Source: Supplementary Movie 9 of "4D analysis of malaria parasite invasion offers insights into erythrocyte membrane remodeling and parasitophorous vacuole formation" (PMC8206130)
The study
The authors use lattice light-sheet microscopy to film live Plasmodium falciparum (3D7) merozoites meeting human erythrocytes in 3D over time, and follow the host membrane during these encounters.

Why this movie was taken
To map relative cholesterol in the erythrocyte membrane. Erythrocytes carry the dye Di-4-ANEPPDHQ, whose emission is split into two bands (500–580 and 610–710 nm) and combined into a generalized polarization (GP) ratio; the authors use higher GP as a sign of more cholesterol. The title card shows the membrane on a purple–cyan–yellow scale; yellow is probably the high end, but the card gives no values. Parasites are labelled with Mitotracker Deep Red (magenta). The views are 3D renderings; in the matching figure a clipping plane cuts the cells open, so cut edges may be visible. No inhibitor or cholesterol depletion is mentioned for this movie. Imaging was at about 36 °C. The file opens with a title card; a clock (h:min:s) is printed at upper right of the imaging view. Scale bar 2 µm.

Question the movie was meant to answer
Does relative cholesterol in the erythrocyte membrane vary in space or time during its encounter with a parasite, and if so where and when?

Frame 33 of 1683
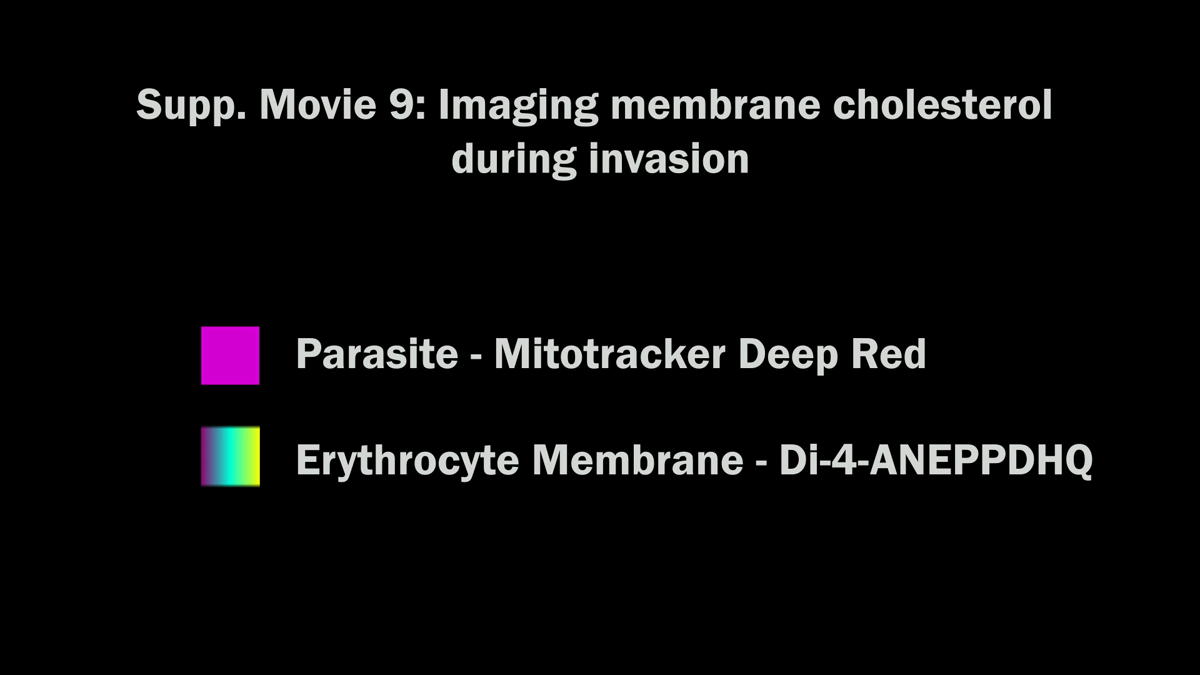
A *Plasmodium falciparum* merozoite, about a micrometre long, must enter an erythrocyte to replicate. From other work, it attaches, often deforms the host surface, and reorients its apical end. Its rhoptries and micronemes then secrete adhesins and the RON complex, which with AMA1 forms a tight junction. The parasite's actin–myosin motor drives it through that ring while a parasitophorous vacuole forms around it, usually within tens of seconds (PMC4344246). The mature erythrocyte has no endocytic machinery to help; its bilayer, roughly half cholesterol among its lipids and tethered to a spectrin skeleton, must bend and supply at least part of the vacuole membrane.

Cholesterol packs and stiffens that bilayer, so local enrichment or depletion could affect receptor clustering, bending or vacuole formation. Di-4-ANEPPDHQ shifts its emission to shorter wavelengths in cholesterol-rich, ordered lipid, which raises GP. In model membranes its GP follows cholesterol more closely than it follows fluidity (PMC5802044), but hydration, membrane potential and nearby proteins can also move it. GP is therefore an indirect measure of cholesterol. Mitotracker Deep Red accumulates in the parasite's energized mitochondrion and locates the merozoite.

No cell is in view yet: the title card only pairs Mitotracker with the parasite and the GP scale with the host membrane, so neither contact nor baseline cholesterol can be judged.

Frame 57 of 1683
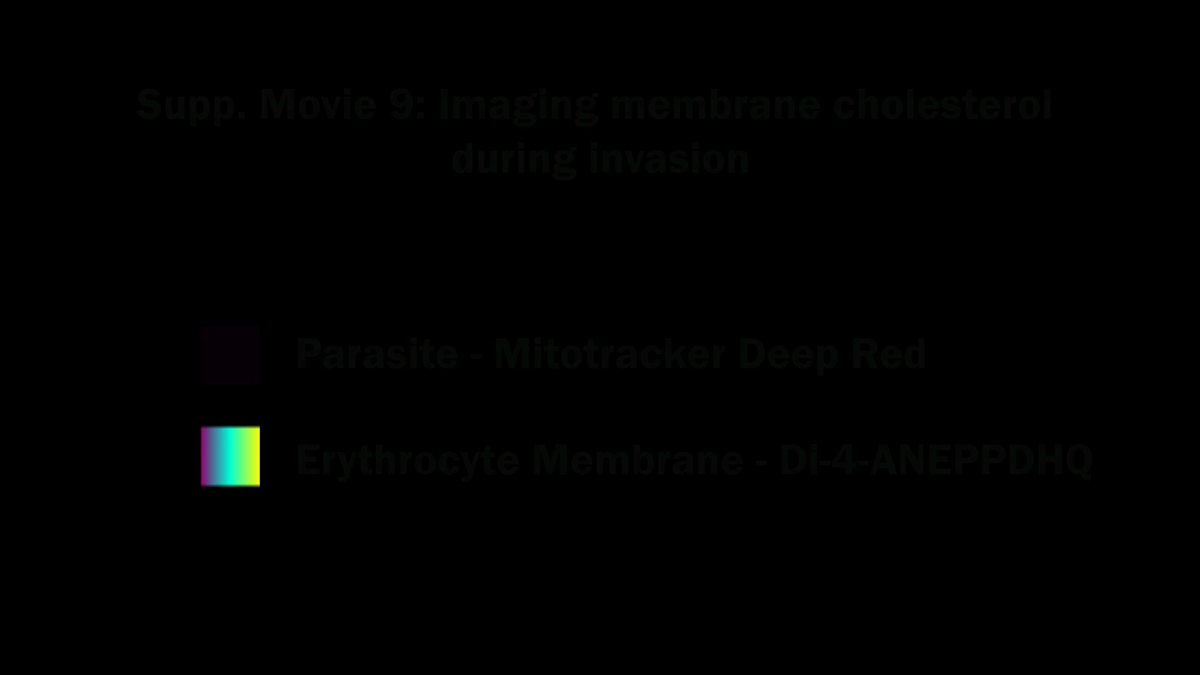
Neither the merozoite nor the erythrocyte has appeared yet. Only the title card fades, so the dimming of the Mitotracker key does not report a loss of parasite mitochondrial potential, and host membrane order remains unknown.

When the cells appear, the erythrocyte membrane away from the parasite will be the internal reference. Cholesterol diffuses within a fluid bilayer in seconds, so a lasting GP difference confined to the contact site or the vacuole would suggest that something holds it there, such as parasite-secreted lipid or protein, strong curvature, or a junction that sorts membrane components. A shift across the whole cell would point instead to a general change in lipid packing, or to dye and bleaching effects. These are possibilities to test, not yet findings.

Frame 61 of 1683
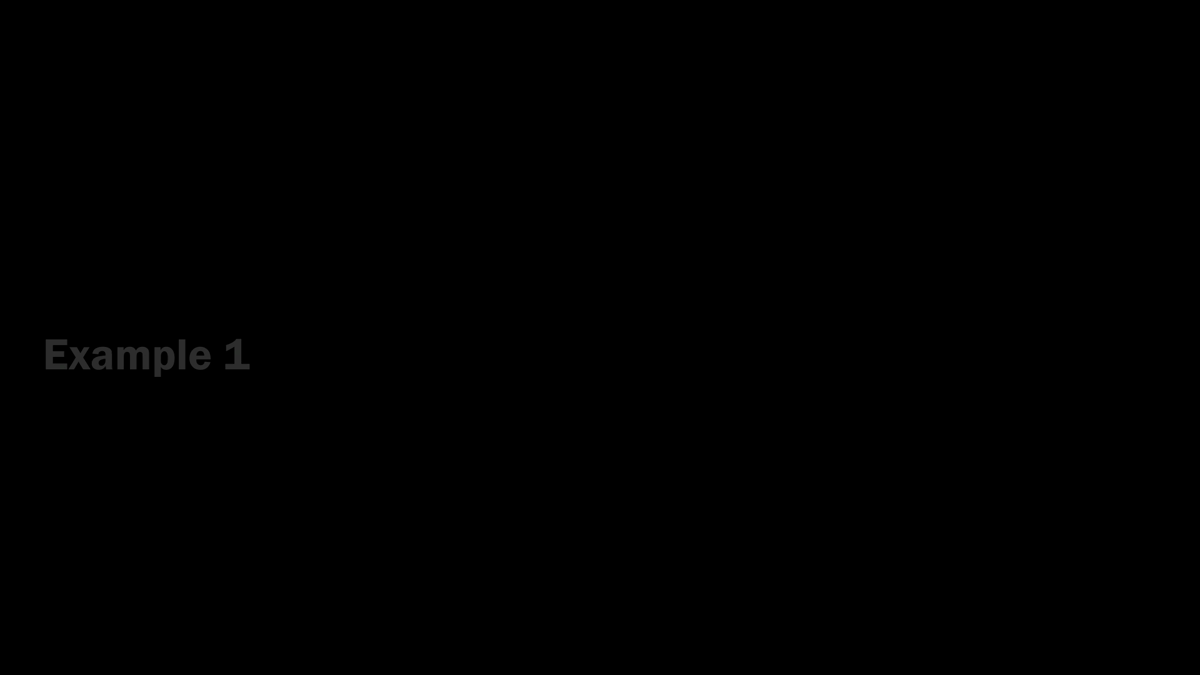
The merozoite and erythrocyte are still out of view, so neither contact nor membrane order can be read yet; only an "Example 1" label has appeared.

The label implies that more than one encounter will follow, which matters because individual merozoites and host cells differ. From other work, many merozoites that attach never invade, and erythrocytes vary with age in lipid content, shape and deformability, so baseline GP may differ from cell to cell. Each erythrocyte is therefore best compared with its own membrane before contact and away from the parasite. A GP change tied to the parasite should recur at the same place and stage in separate encounters, whereas a patch seen in only one could reflect that cell's own lipid heterogeneity or noise in the ratio.

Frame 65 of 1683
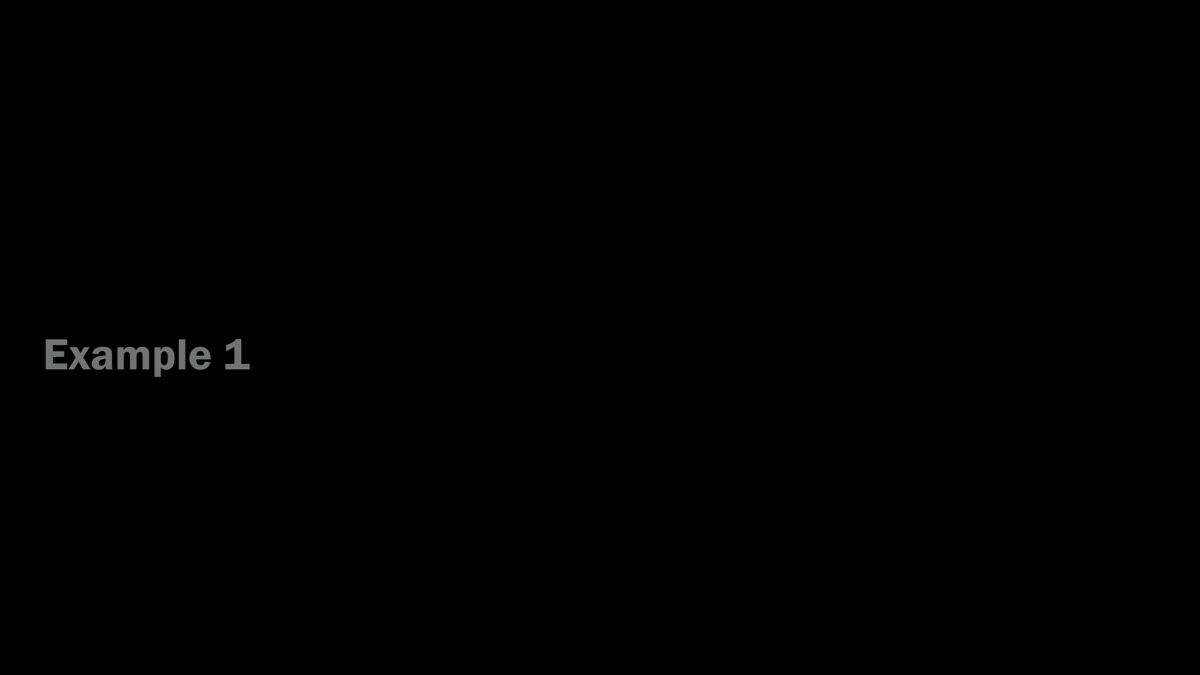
Neither the merozoite nor the erythrocyte is in view yet. Only the "Example 1" title has brightened, so this interval says nothing about contact, invasion or membrane order.

One caution for reading the first contact is that the two plasma membranes will probably lie closer together than light microscopy can separate. Di-4-ANEPPDHQ was loaded into the erythrocyte, but some dye could transfer to the merozoite's surface, whose lipid composition differs from the host's; from other work, parasite membranes are relatively poor in cholesterol. A GP shift right at the contact could therefore mix signals from both membranes, without any cholesterol having moved within the host bilayer.

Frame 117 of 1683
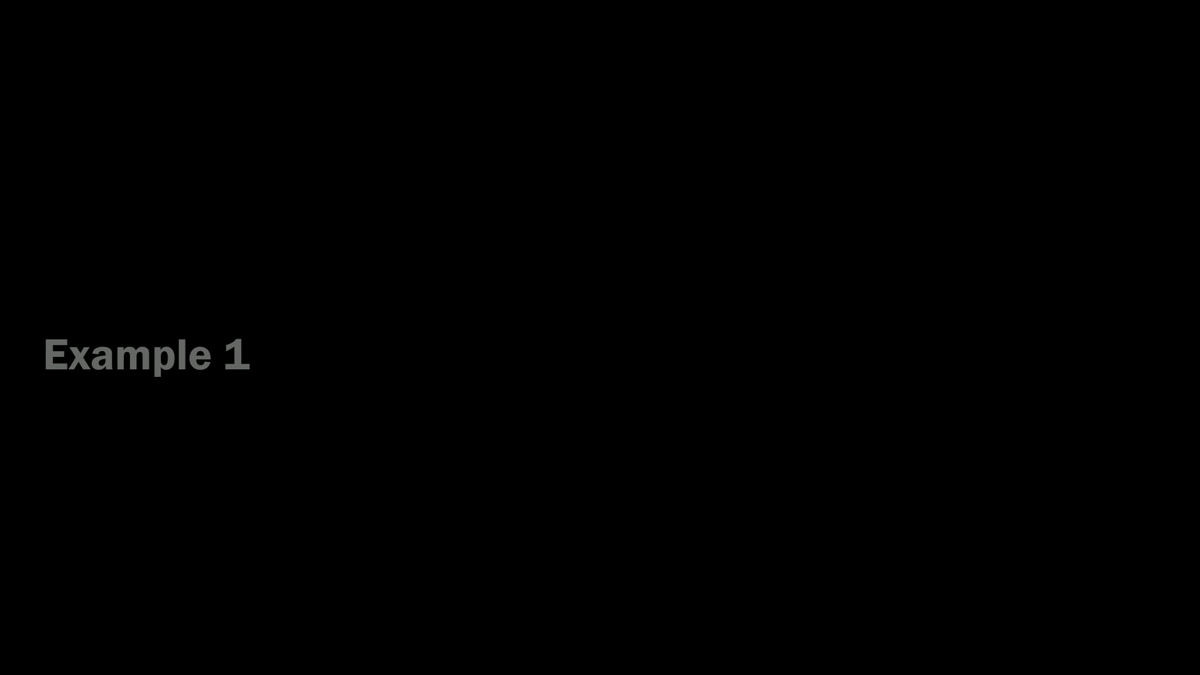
The merozoite and erythrocyte are still unseen: the "Example 1" title has reached full brightness and is now fading, so nothing has been learned about contact or host membrane order.

The stage at which this encounter opens will decide what its GP map can show. From other work, merozoites stay invasive for only minutes after leaving their host cell, and attachment can follow within seconds of meeting a new one. If the merozoite is already touching the erythrocyte in the first view, the pre-contact baseline I proposed earlier will be missing, and only membrane away from the parasite can serve as reference. That is a weaker control, because a GP difference at the contact could then have been there before the parasite arrived, perhaps even favouring attachment, rather than being caused by it.

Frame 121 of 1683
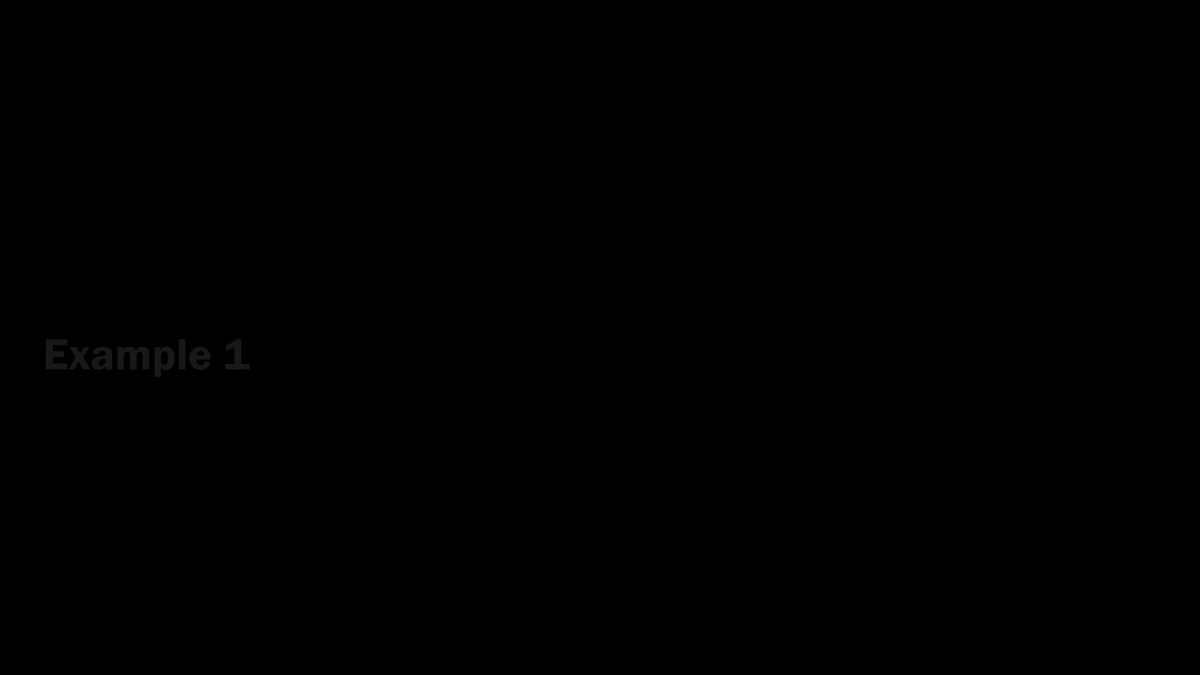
The merozoite and erythrocyte remain out of view while the "Example 1" title fades almost to black, so this interval adds no evidence about contact, invasion or cholesterol.

When they appear, Mitotracker will give the parasite's position but not its outline, because it marks the mitochondrion and not the merozoite surface. Host membrane carrying Di-4-ANEPPDHQ will therefore have to show how far entry has gone. A merozoite that is only attached should lie outside a continuous host surface, possibly in a dimple. One that is entering should sit in a deepening pocket still joined to that surface, and one that has finished should lie inside the cell, probably within a dye-bearing vacuole membrane. Telling these stages apart is needed before any GP difference can be assigned to attachment, entry or vacuole sealing.

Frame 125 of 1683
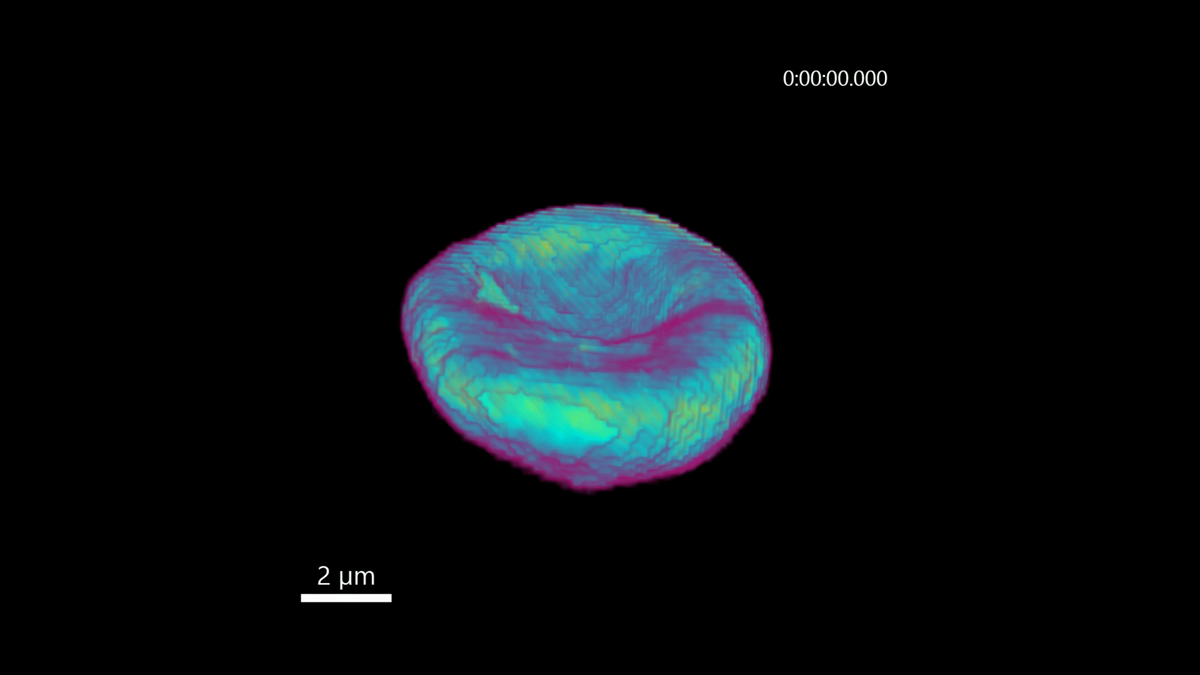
The erythrocyte opens the sequence at clock zero as a resting discocyte about 8 µm across, its central dimple intact and no obvious pinch or pit in the exposed surface. From other work, the spectrin skeleton and a membrane area exceeding that needed to enclose the cell's volume maintain this shape. That excess gives the cell slack to deform and probably helps it wrap a merozoite without bursting.

No distinct Mitotracker body is visible, so this may be the pre-contact baseline I hoped for, although a merozoite could be hidden beneath or inside the cell.

Relative GP is already uneven: mostly intermediate, higher on parts of the outer rim and the far wall of the dimple, and lower along the dimple's near lip. Patchiness alone therefore cannot be credited to the parasite. The brightest rim patch is flat with a jagged border, so it is probably where the edge of the imaged volume slices the cell, not a lipid domain. The low band around the cell's outline is probably an edge effect of the rendering, and the lip may share it, so neither yet shows that curved membrane is cholesterol-poor.

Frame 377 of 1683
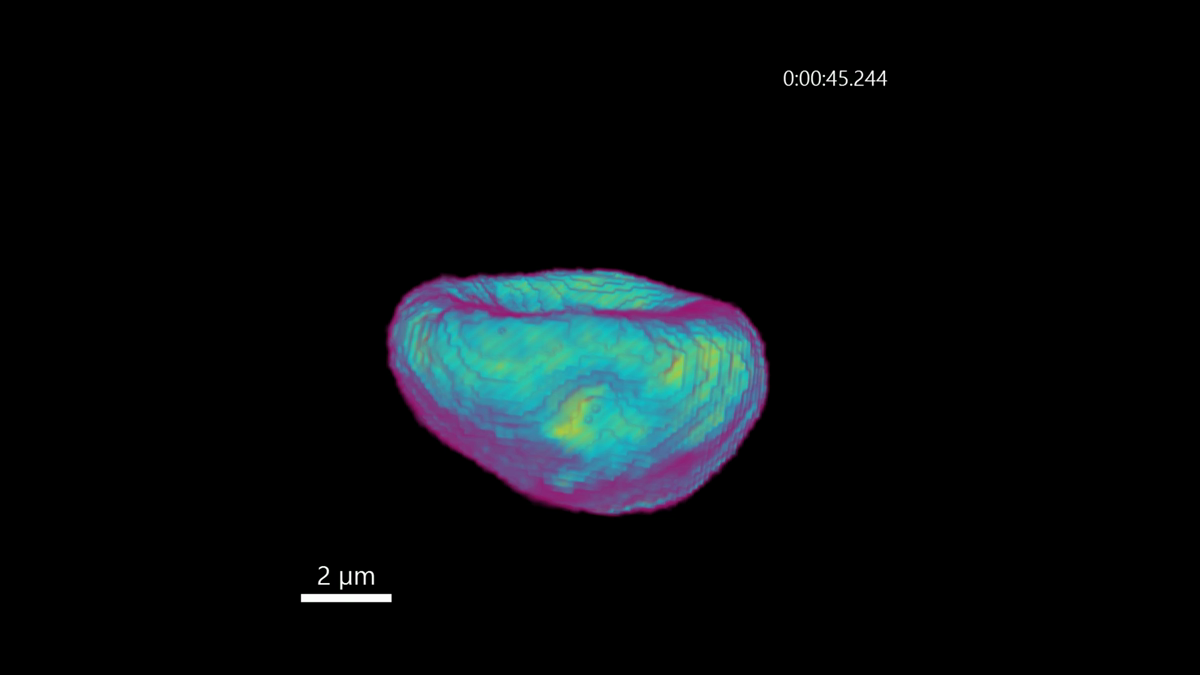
The merozoite reaches the erythrocyte early: a Mitotracker-labelled body overlies the cell's outer flank by about 10 s, shifts along it, and by 42.5 s sits, about 1 µm across, in a small recess. From other work, deformation before entry averages about 10 s (PMC4344246), so this merozoite seems slow to commit, unless firm attachment came later than the overlap suggests. The edge of the imaged volume slices the body as it arrives, so its apparent shrinking does not measure how far it has sunk in.

With that body absent from the view, the host membrane there shows a shallow hollow edged by a compact, crescent-shaped patch of high GP, which the authors caption as high cholesterol at the invasion site. All views from 42.5 to 45.2 s show the same moment, so the body's disappearance and the cell's tilt show neither entry nor host deformation, and the patch's lifetime is still unknown.

Views around the cell at clock zero showed no clear Mitotracker body, supporting a pre-contact baseline. Against that baseline the patch is newly focused, though the rim away from the parasite is comparably high. The parasite may gather ordered lipid, or attach where it already lies; rhoptry lipid or curvature could also contribute.

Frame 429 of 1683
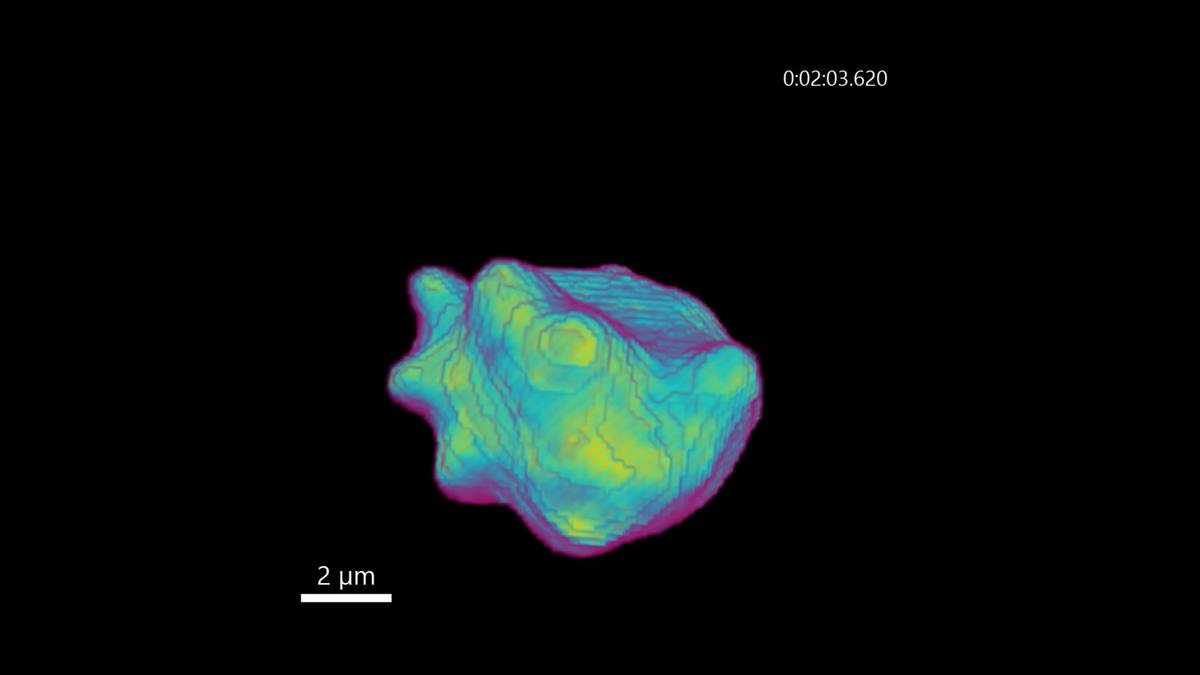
The erythrocyte is crenating into an echinocyte, abruptly and late: it stays smooth until about 102 s, buckles with a few blunt bulges by 106–111 s, and has several projections by 124 s. From other work, crenation usually starts 20–60 s after the merozoite is inside (PMC4344246), and is linked to calcium influx and ion loss at the apical contact or to parasite-secreted material. Either could disturb the balance between bilayer leaflets and the spectrin skeleton. The hollow is shallower at 54 s and gone by about 63 s, some 45 s before crenation, so entry around then would fit that timing. Echinocytosis can also follow blocked invasion, so it does not prove entry here; with no Mitotracker body displayed, the parasite's position is unknown.

The crescent of high GP lost its sharp outline as the hollow flattened, as if the pocket had sealed or the merozoite had let go, but a more diffuse high patch stayed on that flank. High GP then spread, from about a tenth of the visible surface at 45 s to about a third by 124 s, including some projections. This broader shift may reflect changed lipid packing, ion balance or dye effects rather than cholesterol gathering at one site.

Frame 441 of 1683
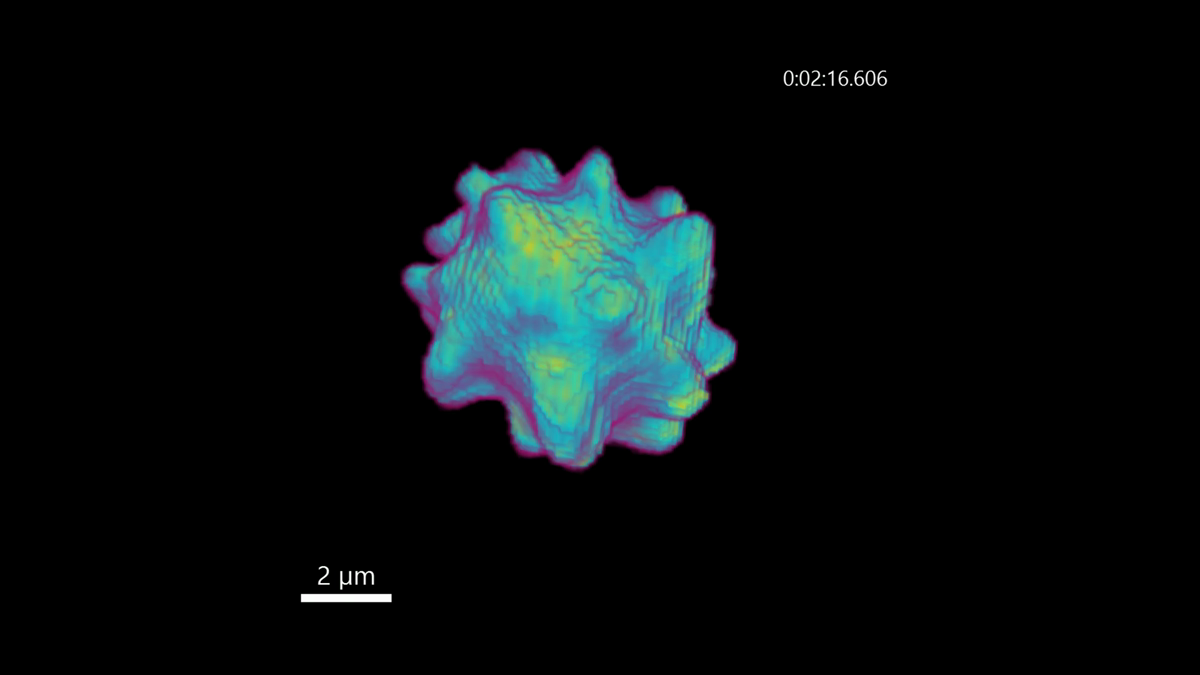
The erythrocyte has gone from a partly crenated disc to an echinocyte with a dozen or more projections, and is rounding toward a sphero-echinocyte. The largest step came within a single imaging interval of about 8 s, ending at 128 s, when projections appeared on the side that had stayed smooth. By 136 s they surround a more compact body, although the cell may also have turned.

From other work, such spicules form when the bilayer's outer leaflet gains area relative to the inner one; the sheared spectrin skeleton sets their size and spacing. From first bulges to full coverage took only about 25–30 s, which suggests a cell-wide trigger, perhaps calcium influx with potassium and water loss, though slowly spreading lipid could have crossed a threshold.

High GP has dropped from about a third of the visible surface to about a sixth, so the broader rise I noted did not last on this side of the cell. What remains is scattered, with the largest patch, about 2 µm across, on a broad face between projections. Some projections carry high GP and others do not, so outward curvature alone does not predict it; lower GP in the valleys could partly be rendering.

